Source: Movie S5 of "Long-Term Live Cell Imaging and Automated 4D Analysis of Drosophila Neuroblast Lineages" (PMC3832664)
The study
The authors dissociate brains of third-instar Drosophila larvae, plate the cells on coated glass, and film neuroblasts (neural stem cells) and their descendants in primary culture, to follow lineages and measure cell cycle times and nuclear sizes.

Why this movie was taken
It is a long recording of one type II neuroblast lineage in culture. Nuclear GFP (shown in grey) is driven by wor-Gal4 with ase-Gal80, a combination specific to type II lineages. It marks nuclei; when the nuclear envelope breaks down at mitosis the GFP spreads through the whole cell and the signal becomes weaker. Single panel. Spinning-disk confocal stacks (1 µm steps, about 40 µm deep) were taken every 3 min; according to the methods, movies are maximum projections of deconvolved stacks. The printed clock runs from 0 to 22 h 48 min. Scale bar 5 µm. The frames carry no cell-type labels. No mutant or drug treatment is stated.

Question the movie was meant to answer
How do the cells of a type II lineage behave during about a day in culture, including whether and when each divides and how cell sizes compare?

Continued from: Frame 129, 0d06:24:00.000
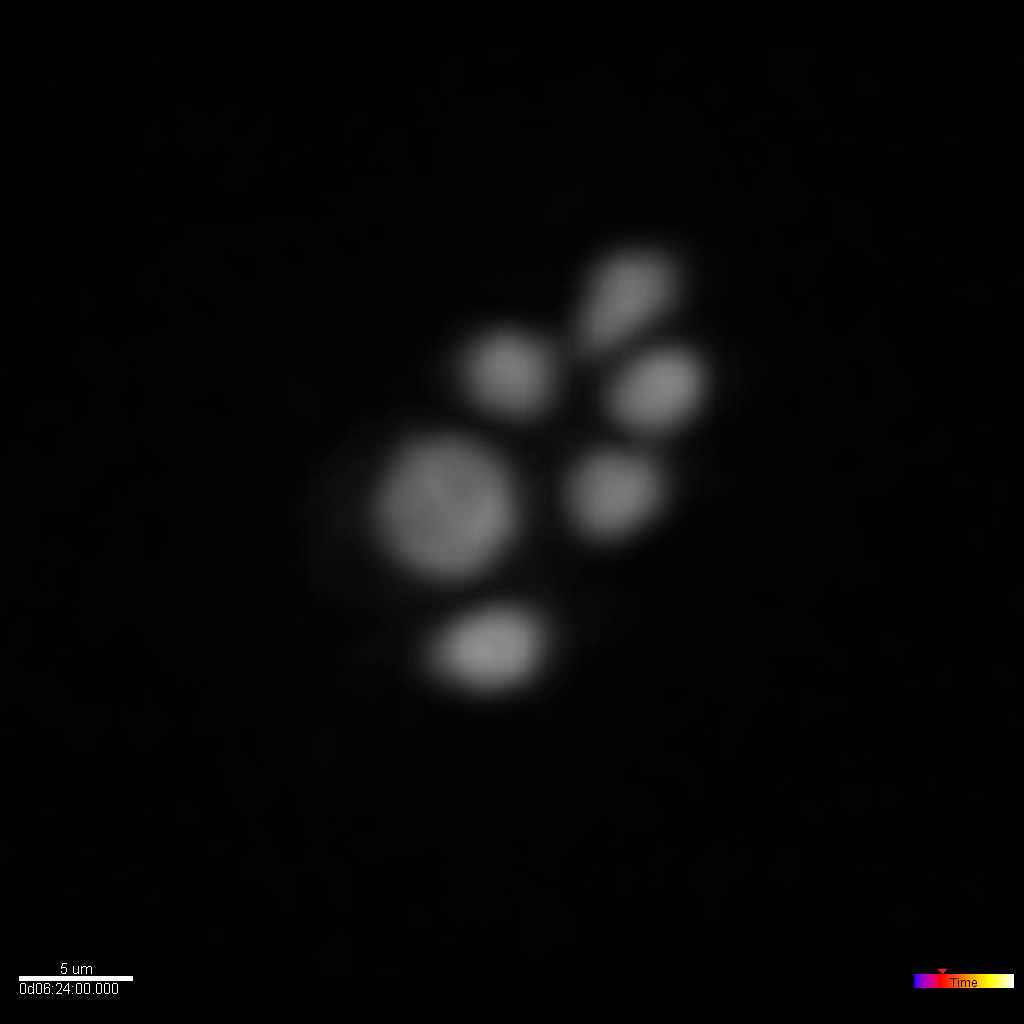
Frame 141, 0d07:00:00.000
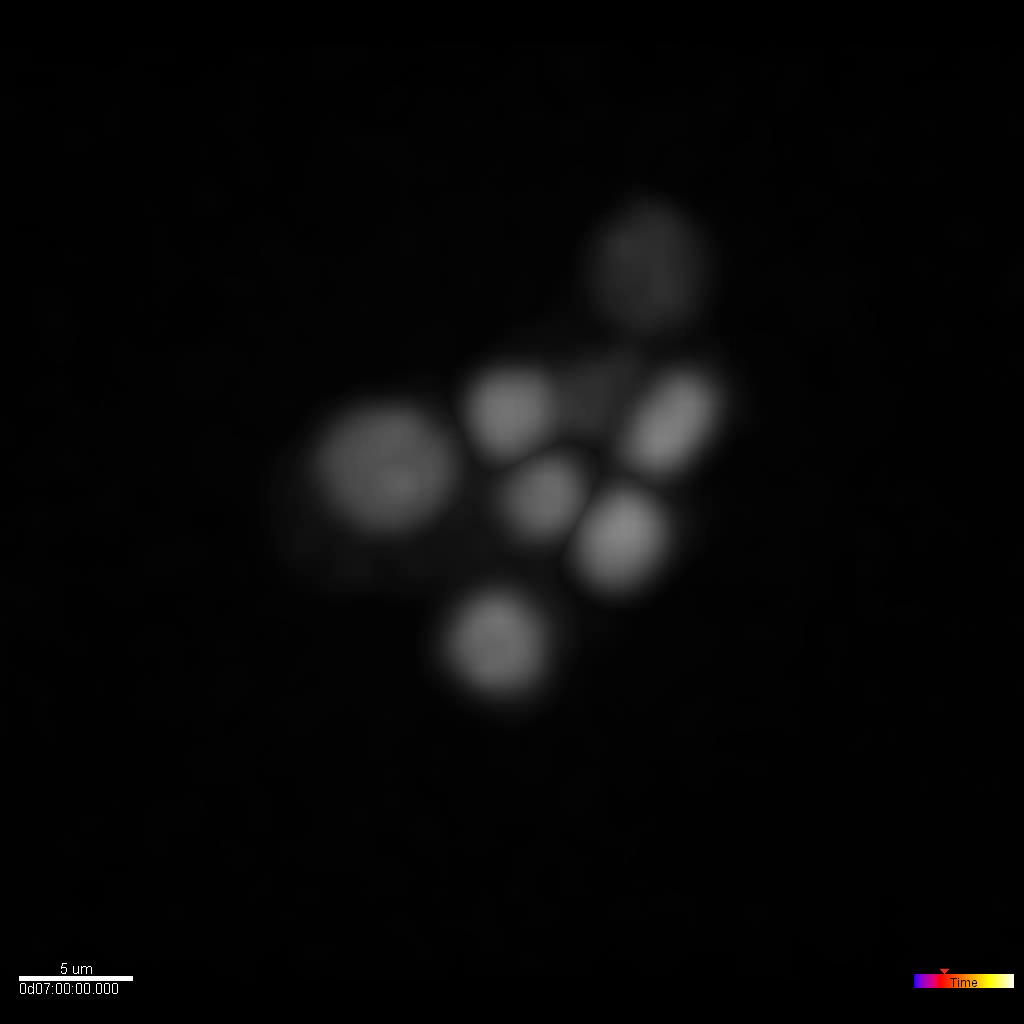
The first daughter has apparently begun dividing as an INP, just after the neuroblast's fifth asymmetric division. The neuroblast's envelope broke down between 6 h 27 and 6 h 30 min, roughly 78 min after its last breakdown. By 6 h 42 min its fifth daughter lay among the neuroblast, third and fourth daughters; both nuclei then reimported GFP, the daughter's faster.

The first daughter dimmed by 6 h 48 min and was a rounded, diffuse cell about 6 µm across at 6 h 54 min, marking mitosis. By 7 h a smaller, equally dim body lay on its cluster side, probably a ganglion mother cell, although neither nucleus has visibly re-formed. Entering mitosis just under 6 h after birth supports the idea that its long pause was INP maturation, when Brat and Numb block reversion to a neuroblast; other work puts this commitment period at about 6–8 h [PMC8657492].

The older neighbour flattened beside the mitotic neuroblast and rounded afterward, reviving mitotic pressure as one cause of its shape changes.

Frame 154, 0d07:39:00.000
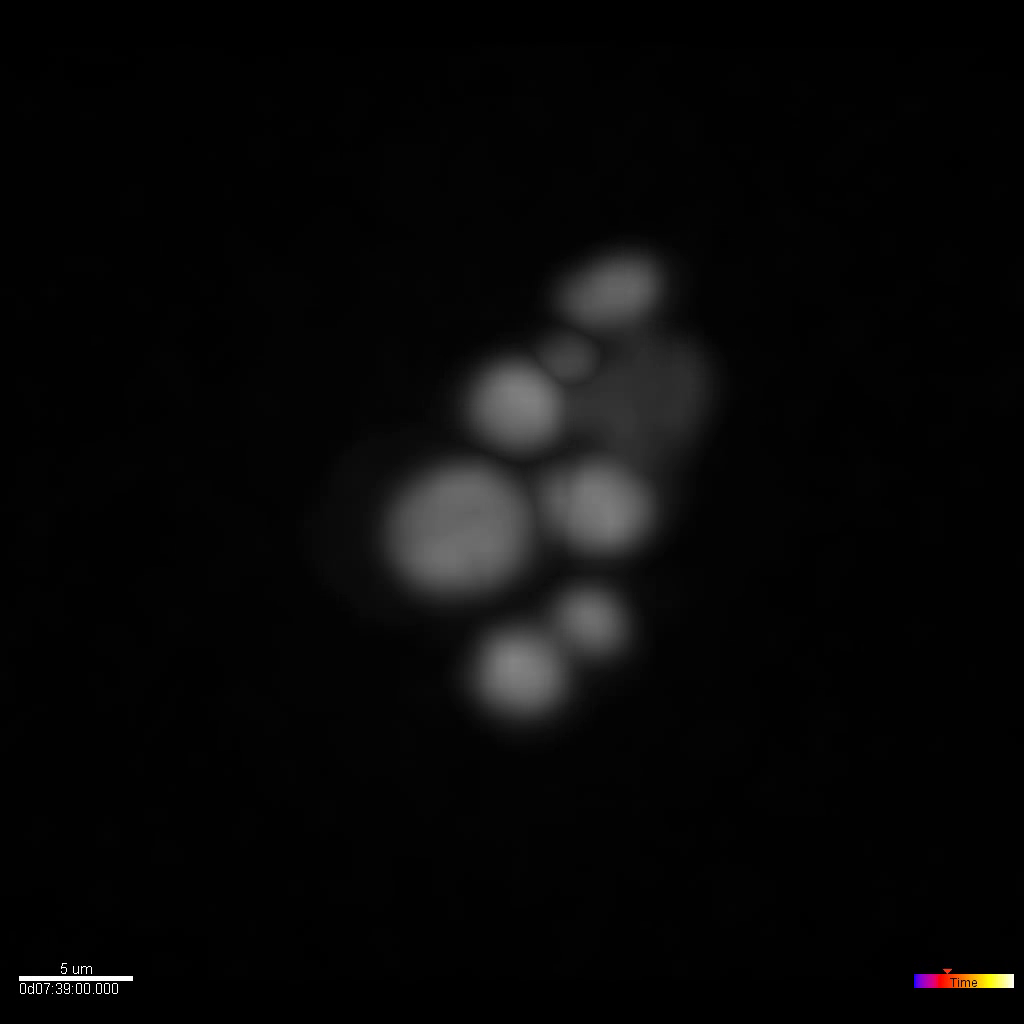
Three small cells are now behaving as mature INPs. The first daughter's division is confirmed: by 7 h 06 min both products were enclosing GFP again, and the nuclei now measure about 4–4.5 and 2.5 µm. The smaller cell is probably a ganglion mother cell.

The older neighbour then divided. GFP filled its rounded cell, about 6 µm across, at 7 h 06 min; the cell elongated at 7 h 12 min and was two unequal cells by 7 h 18 min. This also favours an INP, because ganglion mother cells typically divide more equally. Its wait of over 7 h suggests a slower maturation or a division before filming.

The second daughter lost its nuclear envelope between 7 h 27 and 7 h 33 min, about 5 h after birth. It is now dim, diffuse and broadened, perhaps starting anaphase, with no separate daughter resolved. Similar delays in two successive daughters suggest a cell-intrinsic maturation timer, though shared signals remain possible.

The neuroblast stays in interphase, about 70 min after its last mitosis, and has moved closer to its daughters.

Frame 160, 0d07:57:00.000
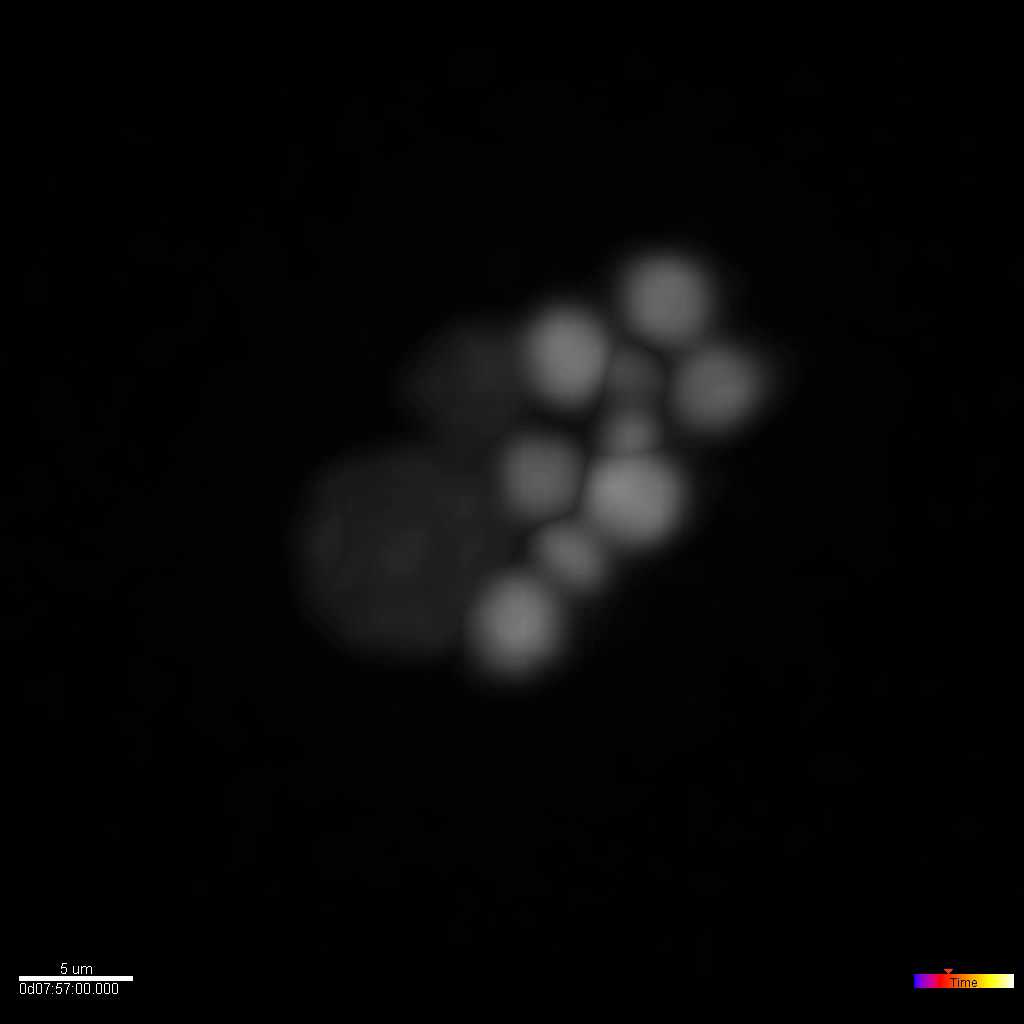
The second daughter has divided asymmetrically as an INP, and the neuroblast has followed with its sixth asymmetric division. The broadened INP resolved into two unequal cells by 7 h 42 min, supporting the anaphase reading. GFP was returning to both by 7 h 48 min; the nuclei now measure about 4 and 2.5 µm, the smaller presumably a ganglion mother cell's. Like the first daughter's bud, it faces the cluster, so contact with relatives may orient INP polarity, although two cases prove little.

The neuroblast lost its nuclear envelope between 7 h 45 and 7 h 48 min, about 80 min after its previous breakdown. It rounded against the row of daughters, then by 7 h 57 min had a smaller cell beside what is probably the fourth daughter. Both products remain diffuse, so neither envelope has visibly resealed. Beside the neuroblast, the probable fifth daughter's nucleus is rounder and less overlapped, perhaps as mitotic crowding eases. The younger daughters have not divided.

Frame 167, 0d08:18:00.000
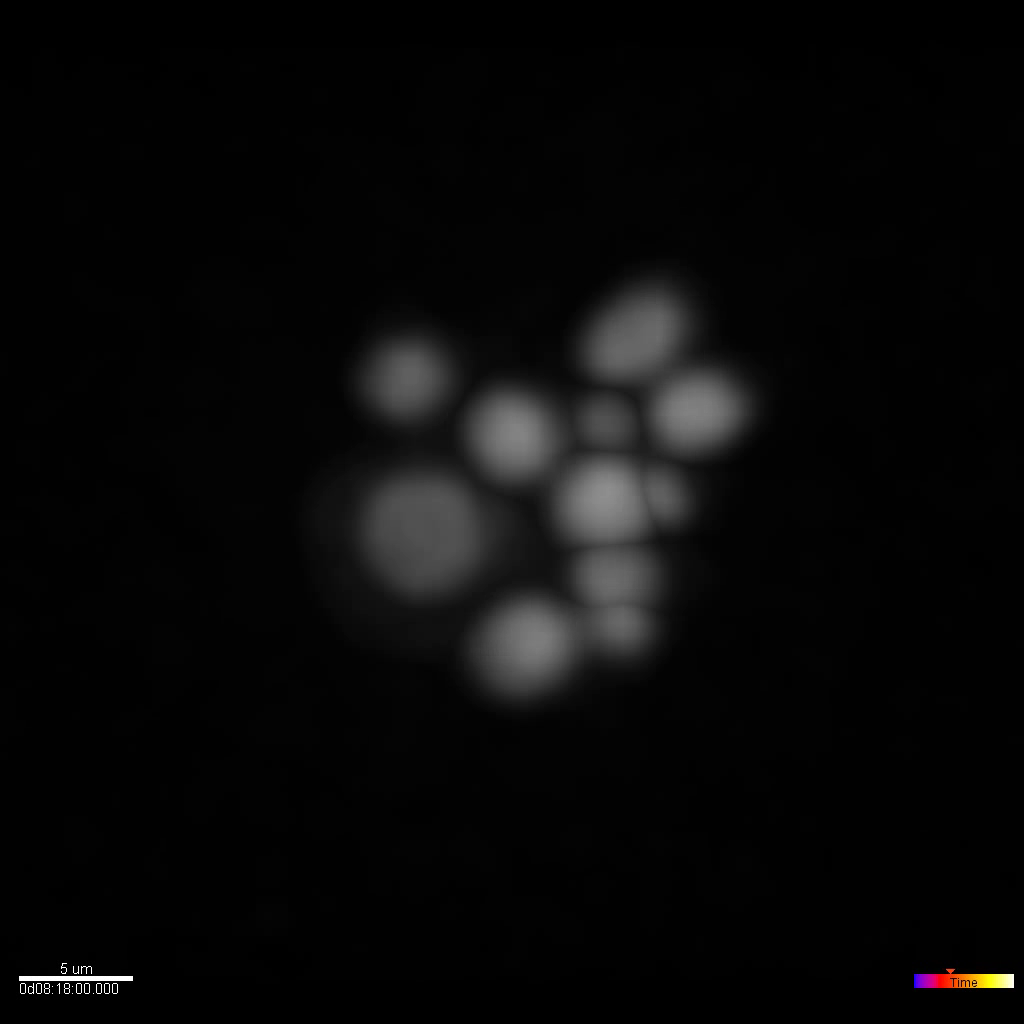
The sixth asymmetric division is complete: both products have rebuilt nuclear envelopes and are re-importing GFP. The daughter's nucleus is taking shape by 8 h 03 min, and the neuroblast's is only a faint patch then but distinct by 8 h 12 min. They now measure about 4 and 5.7 µm. From envelope breakdown to clearly refilled nuclei took roughly 25 min. The neuroblast's nucleus re-forms off-centre, toward the new daughter, while the cytoplasm behind it dims as import clears the GFP.

The small cells meanwhile change partners. The fifth daughter slides between the bright third daughter, which has not yet divided, and the ganglion mother cell of the older neighbour, which shifts outward. The second daughter's presumed ganglion mother cell drops from view beside the third daughter and apparently reappears on its outer side. Their contacts are therefore probably adhesive but fluid, with neuroblast relaxation after mitosis perhaps freeing space. A small cell can thus end up against a progenitor that did not produce it, so contact alone is a poor guide to kinship. No small cell enters mitosis; the elongating outer nucleus keeps its GFP.

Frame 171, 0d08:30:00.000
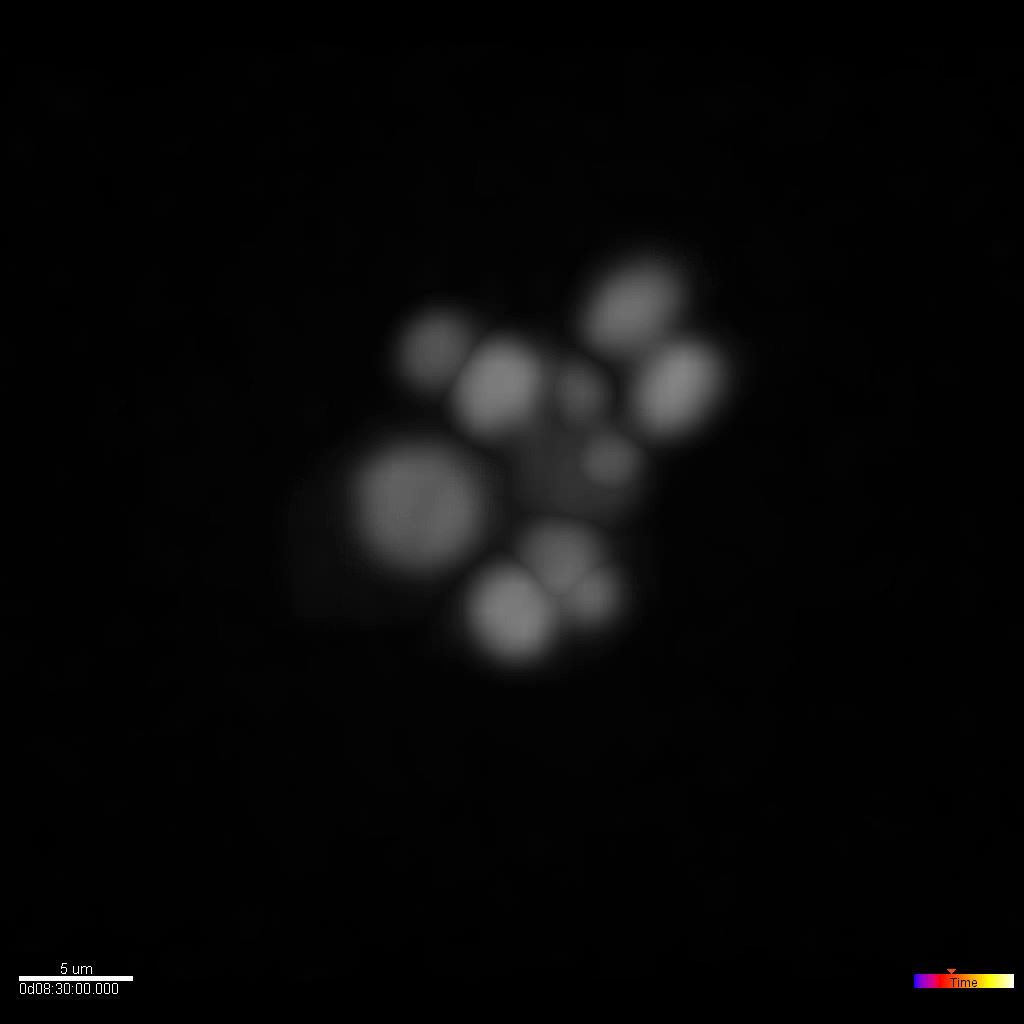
The third daughter, at the centre of the cluster, has entered mitosis for the first time. Its nucleus, previously the brightest, was intact at 8 h 24 min; by 8 h 27 min its envelope had broken down and GFP was diluted through a cell about 6 µm across. It remains undivided at 8 h 30 min, probably around metaphase. The compact nucleus overlapping its edge was already there: it is the second daughter's presumed ganglion mother cell, still in interphase, which had moved in beside it.

The third daughter is about 4½ h old, a little younger than its two older sisters were when they first divided, at just under 6 and about 5 h. All three pauses are several times longer than the neuroblast's cycle, which again fits a maturation period before the first INP division.

The fifth daughter separated from it just before envelope breakdown, perhaps displaced by early rounding. The neuroblast's nucleus brightens slightly and nears 6 µm as GFP import continues in interphase.

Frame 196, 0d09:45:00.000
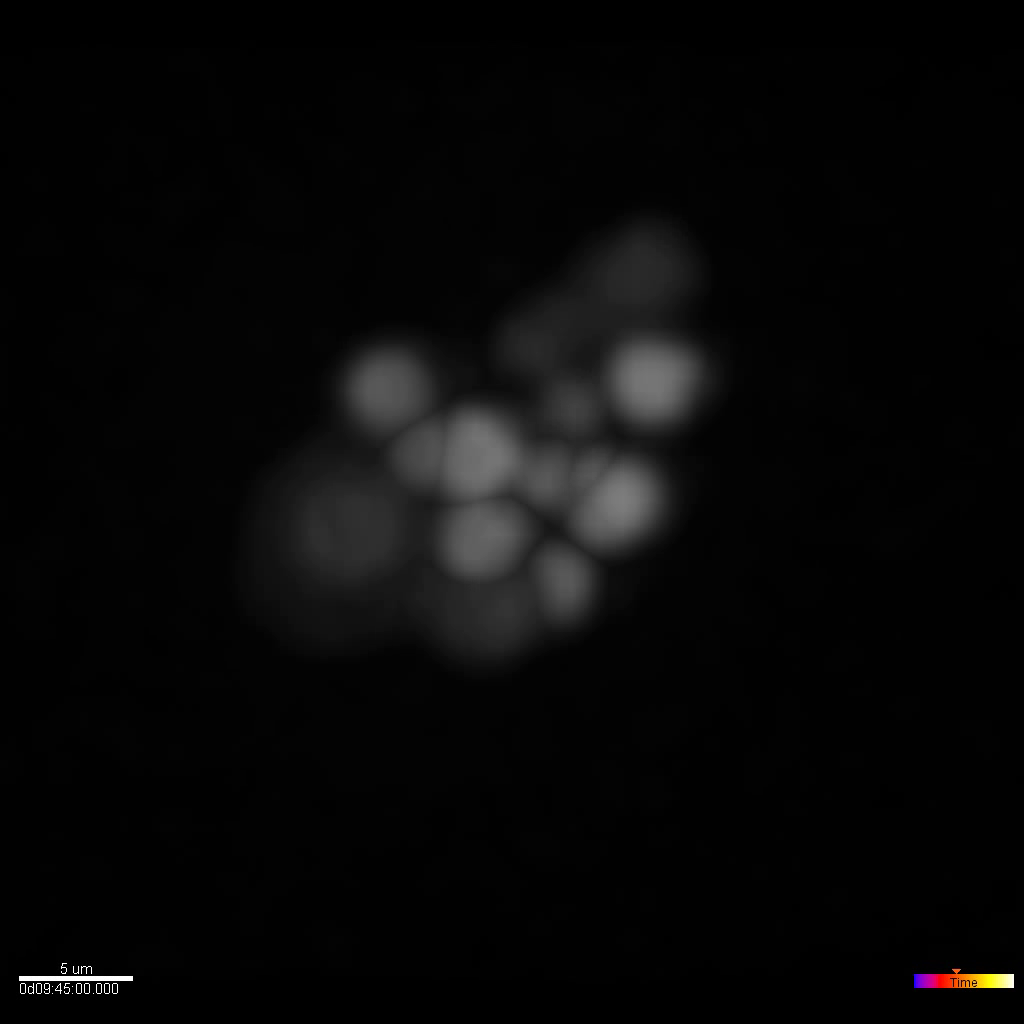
Two INPs begin second divisions while the neuroblast makes its seventh. The third daughter's mitosis was asymmetric: it split by about 8 h 42 min, and by 8 h 54 min its larger product had re-imported GFP. Its new small cell, presumably a ganglion mother cell, lies beside the second daughter's older one, so the two neighbours come from different INPs.

The neuroblast was intact at 9 h 12 min and diffuse by 9 h 15 min, 87 min after its previous breakdown; by 9 h 21 min a smaller body was attached. The daughter's nucleus refilled first again, while the neuroblast's is still dim.

The first daughter rounded by 9 h 33 min and is now two unequal, diffuse cells, the smaller facing the cluster as at its first division, so its budding axis is probably retained. Beside the neuroblast, the older neighbour has just lost its envelope again. Both last broke down their envelopes around 7 h, so each took about 2.7 h between mitoses. Once mature, these INPs cycle far faster than their 5–6 h maturation, although still more slowly than the neuroblast.

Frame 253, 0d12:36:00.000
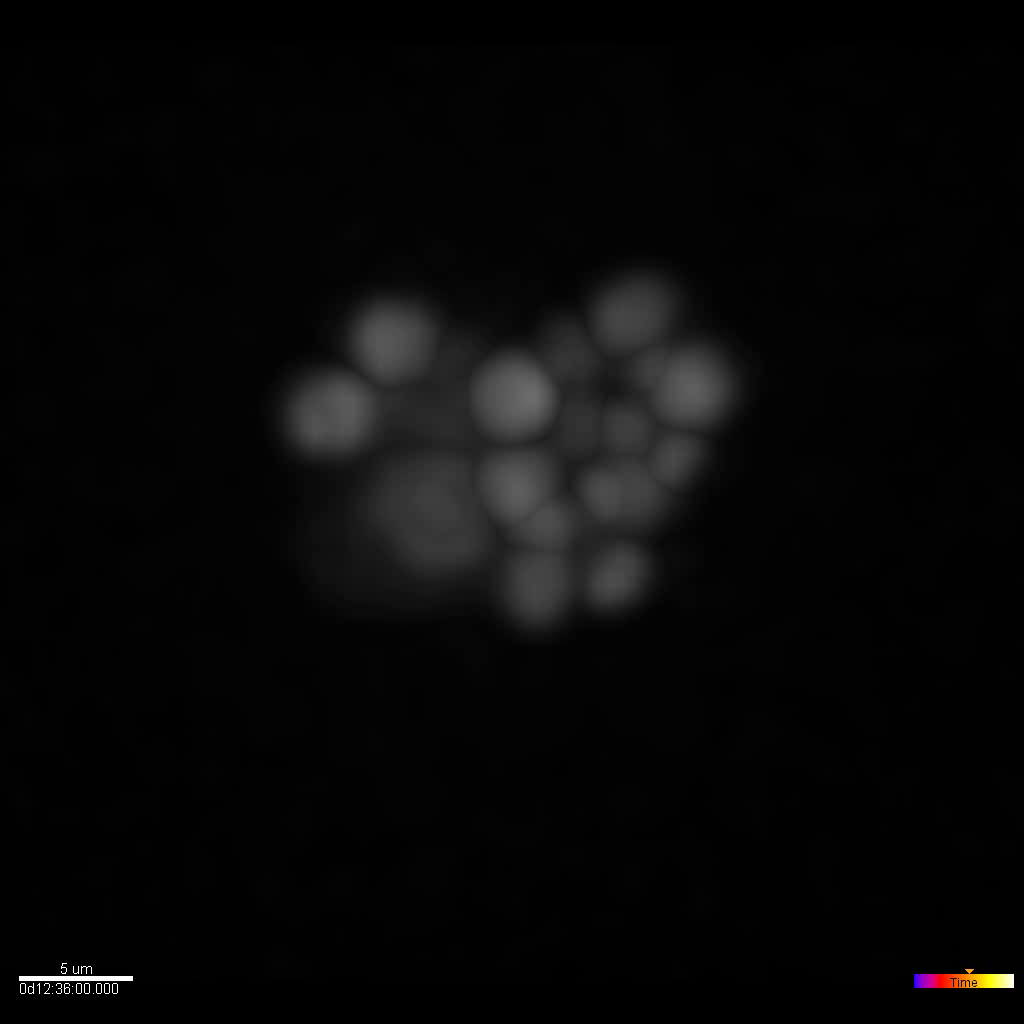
The neuroblast has slowed while its progeny keep multiplying. It was intact at 11 h 12 min and diffuse by 11 h 15 min, 2 h after its seventh breakdown. From 11 h 24 min a diffuse small cell appeared around the sixth daughter, probably the eighth daughter. The neuroblast's new nucleus was only faint by 11 h 57 min and is still dim at 12 h 36 min, over 80 min after breakdown against about 25 min earlier. Mitotic exit or import has probably slowed, as nutrients fall or light stress builds up.

First INP divisions continue on schedule: the fourth daughter lost its envelope at 10 h 03 min and the fifth at 11 h 09 min, each about 4½–4¾ h after birth. The second daughter divided again from 10 h 03 min, 2½ h after its first mitosis; the third waited 3¾ h, until about 12 h 12 min. Another progenitor beside the neuroblast, probably the sixth daughter, became diffuse at 12 h 30 min. A smaller cell near the older neighbour, perhaps a ganglion mother cell, was diffuse from about 11 h 33 min and had refilled by 12 h. Many small nuclei are now dim, probably because GFP is diluted at each division, although bleaching may contribute.

